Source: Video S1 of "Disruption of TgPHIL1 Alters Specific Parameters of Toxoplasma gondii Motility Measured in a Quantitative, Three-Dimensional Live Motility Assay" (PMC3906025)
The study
The authors examine how tachyzoites, the fast-replicating invasive stage of the parasite T. gondii, behave in three-dimensional surroundings, using mouse ear tissue and a gel-based assay. Earlier work was mostly done on coated glass coverslips.

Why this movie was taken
It is the animal tissue part of the study. Freshly egressed RH strain tachyzoites expressing tandem Tomato (RH-OVA-tdTomato, red) were injected into the skin of a C57BL/6 mouse ear. Five minutes later the mouse was euthanized and the ear was removed, embedded in agarose, perfused with oxygenated medium at 37°C and imaged by two-photon microscopy (900 nm excitation). Red reports the parasites; no host structure is labelled in the frames. Single panel. The related still figure is a maximum intensity projection; whether each movie frame is one is not stated. The printed clock runs from 0 to about 10 min 19 s over 99 frames, so about 6.3 s per frame. Playback 31× real speed. Scale bar 29 µm.

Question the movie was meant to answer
What do tachyzoites do in mouse ear tissue over time, and if any move, what are their paths and timing like?

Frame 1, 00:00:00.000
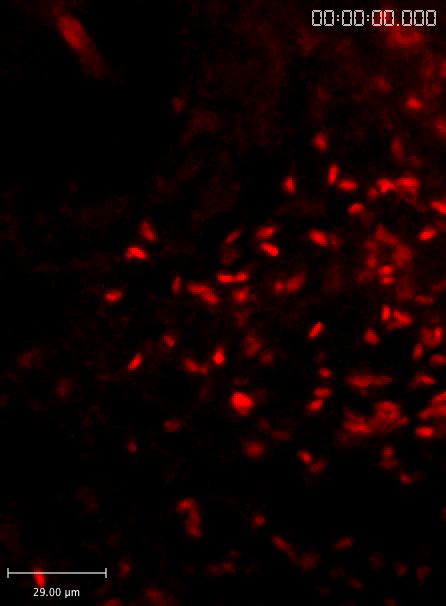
Toxoplasma tachyzoites are crescent-shaped cells that must leave one host cell and enter another to survive. They have no cilia or crawling protrusions and instead glide. Other work shows that micronemes at the apical end secrete adhesins, and that a myosin motor beneath the plasma membrane, acting on short actin filaments, drives these adhesins rearward, pushing the cell forward. On coated glass this gives circular or helical gliding, or upright twirling (PMC2858701). Dermis instead surrounds the parasite with collagen fibres, matrix and host cells, so the experiment asks whether tachyzoites move here, along what paths and with what timing.

Minutes after injection, many tachyzoites are already dispersed in the skin. Single tdTomato-filled cells appear as compact rods roughly 4–6 µm long, close to tachyzoite size. They point in many directions, with a weak shared bias along the axis from the sparse to the dense side. They are denser on one side and thin out across the tissue, probably reflecting where the inoculum was deposited. Larger patches could be clustered parasites, parasites overlapping in depth or parasites held by host cells; without a host label these cannot be separated. The much longer, dim rod in the sparse corner is too large for one tachyzoite and may be an autofluorescent hair. Whether any parasite is gliding cannot be judged yet.

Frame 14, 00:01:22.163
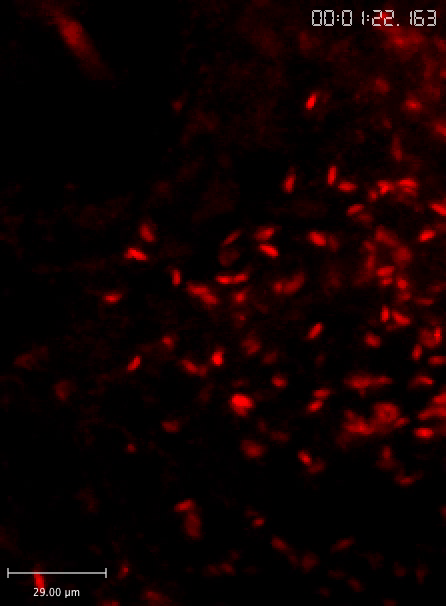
At least two tachyzoites now glide through the skin, while most of their neighbours stay put. At the margin of the dense group, a parasite barely moves until 0:38, then advances in spurts with rests of about 6 s between them, ending about 12 µm, or two body lengths, away. Its fastest steps are near 0.6 µm/s. In the middle of the group, a compact parasite holds its site until 0:57, lengthens into a streak, covers about 14 µm by 1:15 and stops; its first 13 s average 0.8 µm/s. Because neighbouring parasites hold position, tissue drift cannot explain this; the delayed starts and different headings favour motor-driven gliding over fluid flow.

The first cell swings from side to side by 3–4 µm as it advances, turning from a tilted rod to a compact spot and back to a rod tilted the opposite way. It probably pitches in depth, as a twisting path would require, but one short run cannot establish a corkscrew.

Elsewhere, parasites appear or vanish singly, perhaps crossing the imaged depth. The stationary majority may be resting, trapped or already inside host cells.

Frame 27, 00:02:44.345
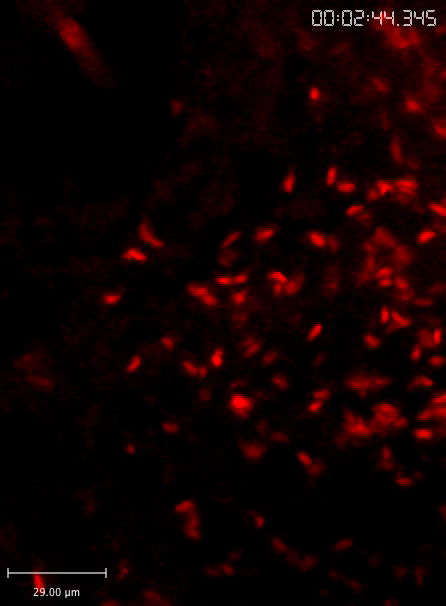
Gliding now looks like short, separate bouts. The parasite that ran at the margin advances only 2–3 µm more, turns into a compact spot by 1:34, as if seen nearly end-on, and then stays put; the mid-group runner also holds its new site. Another tachyzoite curves about 13 µm around to a neighbour, covering 5 µm in its fastest 6 s step (about 0.8 µm/s), then slowing and stopping by 2:00. A third sits still until 1:54, is caught mid-run as a swung rod at 2:00, and is about 8 µm from its start by 2:06 after a bent path of about 10 µm, again near 0.8 µm/s. It then settles into a bent rod, suggesting it reorients out of depth.

Staggered starts among stationary neighbours argue for control within each parasite, probably calcium-triggered microneme secretion and motor activity, known from other work (PMC6168857), rather than shared tissue movement. The stops could reflect lost adhesion, a matrix barrier or host-cell entry. Two end beside other parasites or clusters, but without host labelling invasion cannot be identified.

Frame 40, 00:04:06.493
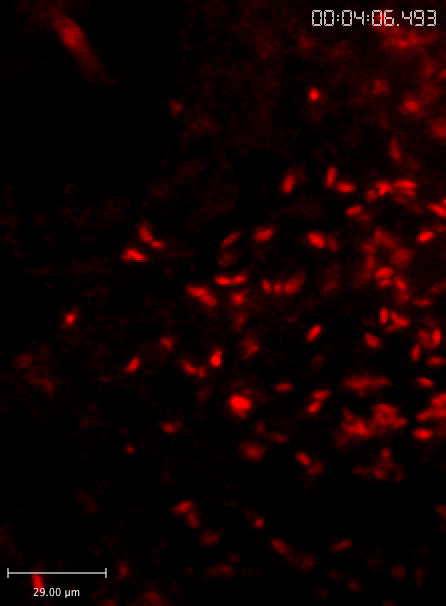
Another parasite pauses and then glides, again as a short, curved bout. On the sparse flank of the group, this tachyzoite holds its site through 3:28, covers about 11 µm by 3:41, turns sharply, runs another 4–5 µm and is settled by 3:54. The first leg averages about 0.9 µm/s and the second starts near 0.7 and fades, so its drive or grip probably weakens after the turn. At the turn it is a hooked rod, and it ends as a short, tilted rod, probably pitched in depth. It stops with no labelled neighbour beside it, so contact with another parasite is not needed to end a run, although an unlabelled host cell or matrix barrier remains possible.

A dimmer parasite also runs, covering about 9 µm between 3:35 and 3:47 to rest against the brightest cluster; a streak midway links the two sites. The bent rod that had rested in a central cluster since about 2:06 stirs again after 3:47, shortening and shifting about 4 µm. The mid-group cell that ran near 1:00 swings at its resting site with little travel. Late on, a faint parasite creeps out of a cluster on the dense side. Most remain still.

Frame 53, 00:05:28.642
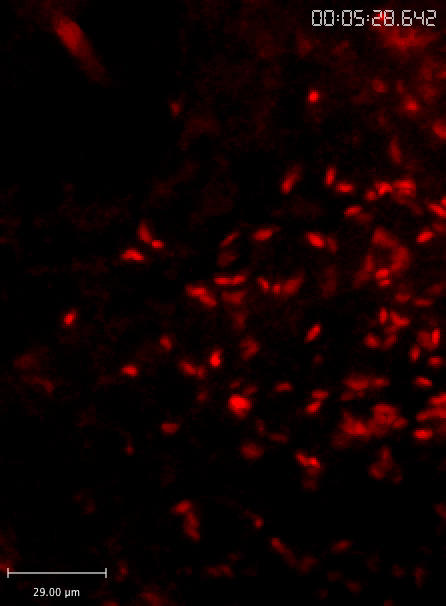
A few tachyzoites run while most stay put, and they head in different directions. At the sparse margin, a parasite swings from upright to sideways by 4:19, then glides on to reach the edge of the field by 4:44, about 12 µm from its start, so it leaves sideways rather than vanishing into depth. Near the dense side, a parasite that had crept out of a cluster takes one quick step of 6 µm by 4:38 (about 0.9 µm/s), then slows to about 0.2 µm/s and comes to rest against a resting pair by 5:03, about 12 µm away in all. Each track can be followed without a gap.

Deeper in the dense side, one parasite waits until 4:38, runs about 10 µm outward by 4:51, at roughly 1 µm/s in its last step, and is gone. A dim one probably slides about 20 µm the opposite way between 4:38 and 5:22, partly hidden by other signal. Opposed headings argue against bulk flow.

The parasite that finished the two-leg run still holds its site, as expected if it lost grip, was trapped or entered a host cell. Another on that flank pivots with about 2 µm of travel, then settles. Resting beside a neighbour could mean a shared attachment site or overlap in depth; invasion cannot be read from this.

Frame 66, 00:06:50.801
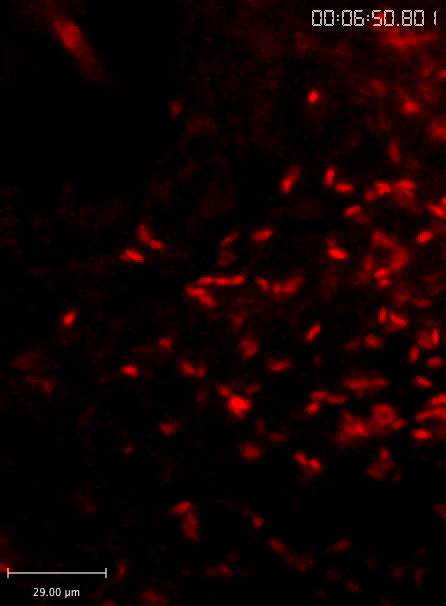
Several long-resting tachyzoites start gliding here within seconds of each other, so rest need not be final. A bright parasite that has held its site since the recording began pivots at 5:54, leaves by 6:06 and reaches a new site about 19 µm away by 6:32 on a nearly straight course. It speeds up to about 0.9 µm/s midway and slows to below 0.3 before stopping, so drive builds and fades within a bout. Its earlier stay was therefore not a completed invasion, unless the parasite later escaped.

A second parasite is the cell that ran near 1:00 and then rested for more than four minutes. It sets off again at 6:00, covers about 9 µm in one 6 s step past the brightest cluster (about 1.4 µm/s), and rests on its far side, about 15 µm away. This stop was clearly reversible, and its heading opposes that of the first cell, which argues against bulk flow. A third covers about 7 µm between 6:00 and 6:13, near 0.55 µm/s, and stops. Three starts so close together could be chance or a shared cue; the movie cannot say.

Another slides about 12 µm over most of a minute to form an end-to-end row with two parasites, possibly following a shared matrix gap. Most others hold still.

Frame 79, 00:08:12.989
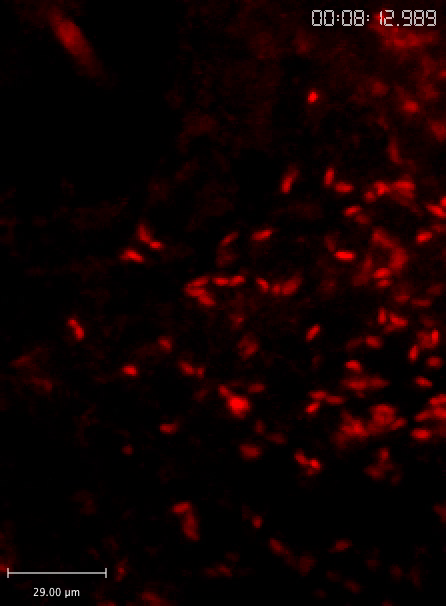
The tachyzoite that glided 19 µm in the last interval restarts and makes the fastest run so far. It advances about 5 µm by 7:03, then hovers and reorients in place until 8:00. At 8:06 it is a bright, stretched rod a few micrometres on, and by 8:12 it lies about 13 µm farther, near 2 µm/s for that step and about 1.2 µm/s over the whole burst. The intermediate sighting, stretched along the line of travel, makes it very likely one cell rather than one parasite leaving depth as another enters. The same parasite therefore creeps and sprints within a minute, so speed is not fixed by the motor alone; adhesion may have improved, or a more open matrix path may have been reached.

The sparse-flank parasite that stopped after its two-leg run stays compact until 7:28, then swings into a bent rod while shifting 3–4 µm by 7:47, so its long rest was not final either. Another slides about 3 µm away from a dimmer neighbour by 7:03, then rests. Late on, the end-to-end row opens as its end member moves off, so that alignment was temporary. Most others hold still.

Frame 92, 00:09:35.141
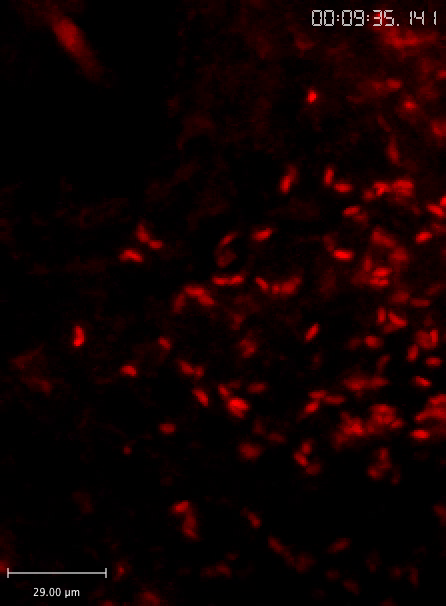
A fast tachyzoite finishes its run and stops, while another leaves a crowded cluster. The sprinting parasite is a blur at 8:19 and by 8:25 is a dimmer rod about 10 µm farther on, where it stays; this stretch averages roughly 0.8 µm/s, and the dimming suggests it moved partly out of focus. The last sighting was therefore a mid-run snapshot.

The brightest cluster lengthens at 8:57, and by 9:03 a parasite lies free along its flank. It is a compact spot about 8 µm away by 9:09, then a tilted rod about 4 µm farther on by 9:22, and rests. The sequence shows a parasite leaving the cluster rather than one rising from depth, so at least that member was not permanently held by a host cell.

Elsewhere, the parasite that left the end-to-end row creeps about 7 µm around its neighbours over most of a minute, perhaps against matrix resistance. Another, in a resting pair, pivots and shifts about 5 µm by 8:38, and the sparse-flank cell edges on 2–3 µm before resting. Most hold still.

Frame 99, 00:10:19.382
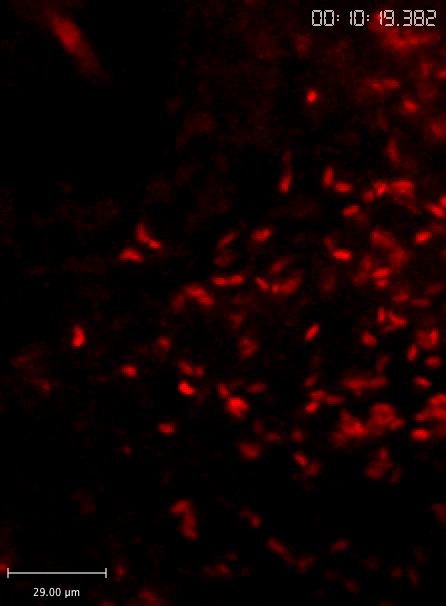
A minority of tachyzoites are still gliding as the recording ends, so motility has not run out in the tissue. The parasite that left the brightest cluster sets off again and moves about 6 µm by 9:47, at roughly 0.3 then 0.7 µm/s. It becomes brighter and more compact beside a small group, then stays, probably after tilting or changing depth.

A dim parasite glides from the dense side to a central cluster, about 23 µm between 9:41 and 10:19. It takes a 6 µm step, pauses until about 10:00, runs at roughly 1.1 µm/s to 10:13 and then slows, so bursts and rests alternate within one journey. Another faint rod leaves a neighbour at about 9:47 and covers about 14 µm toward a small cluster by 10:13, slowing from about 1.2 µm/s. These different headings again suggest individually controlled motors.

Two overlapping parasites appear to separate by 4–5 µm near 10:13. Most hold position: roughly four fifths of the sites occupied at the outset are still occupied. The movie supports intermittent, often curved runs separated by rests. It cannot show whether the resting cells are trapped, inactive or inside host cells, nor establish corkscrew motion.

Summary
Toxoplasma tachyzoites glide without cilia or crawling protrusions. Other work shows that a myosin motor beneath the membrane, acting on actin, pulls secreted adhesins rearward. In this ear tissue most parasites stay put, with roughly four fifths of the starting sites still occupied at the end, while a few at a time make short runs of about 5–25 µm and then rest. In a Matrigel assay too, only a minority (24% in one untreated set) move within a minute (PMC11934331).

The first clear runner starts at about 0:38, advances about 14 µm in spurts, and is a compact spot from 1:34 to the end. A second covers 14 µm from 0:57 to 1:15. Another curves around to a neighbour by 2:00. One on the sparse flank waits through 3:28, runs two legs with a sharp turn, and stops by 3:54. Near 6:00 three resting parasites set off together; one covers 19 µm by 6:32 and, after hovering, sprints at up to 2 µm/s near 8:12. Glides continue to the end. Staggered starts and opposed headings among stationary neighbours argue against drift or bulk flow, so each parasite probably controls its own motor and adhesion.

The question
The movie answers this partly. It clearly shows that some tachyzoites move through ear tissue while most do not, and that movement is intermittent. Displacements between 0:00 and 2:44, and between 2:44 and 5:28, show parasites leaving one site and holding another while neighbours stay. Successive frames at 0:38–1:34, 3:28–3:54 and 5:54–6:32 give the best tracks: straight, curved or sharply turning, with running steps usually near 0.5–1 µm/s and bouts lasting from about 10 s to under a minute. Creeping near 0.1–0.3 µm/s is also seen, as are single steps of 1.4–2 µm/s. Side-to-side swings and changes between rods and spots suggest pitching in depth, but a corkscrew path is not established here; corkscrew-like movement has been reported for single tachyzoites in mouse brain (PMC9765297). Invasion and the cause of rest cannot be read.

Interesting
Some stops are reversible. The mid-group runner of 0:57 rests for more than four minutes and runs again at 6:00, the sparse-flank runner rests from 3:54 to 7:28 and then bends and shifts, and a parasite leaves the brightest cluster near 9:00. Resting may be a pause between motor activations rather than invasion. Confidence is fairly high for the reversibility, low for the cause; a calcium reporter plus labelled host membranes would test it.

Runs seem to favour one axis. About half of some twenty tracked legs lie within 10° of the line between the sparse and dense sides, headed both ways, and the rods weakly share that axis. Matrix fibres or gaps may guide the cells. Confidence is low, since tracks are few and some belong to the same parasite; collagen second-harmonic signal with fast volumetric imaging would test it.

Speed differs within one cell, from hovering to about 2 µm/s within seconds. Local matrix resistance, adhesion or motor activation could set it. Confidence is moderate that the change is real, because intermediate frames link the sightings, but depth travel is not measured. Faster sampling, sparse two-colour mixtures and gels of varied pore size would separate these.

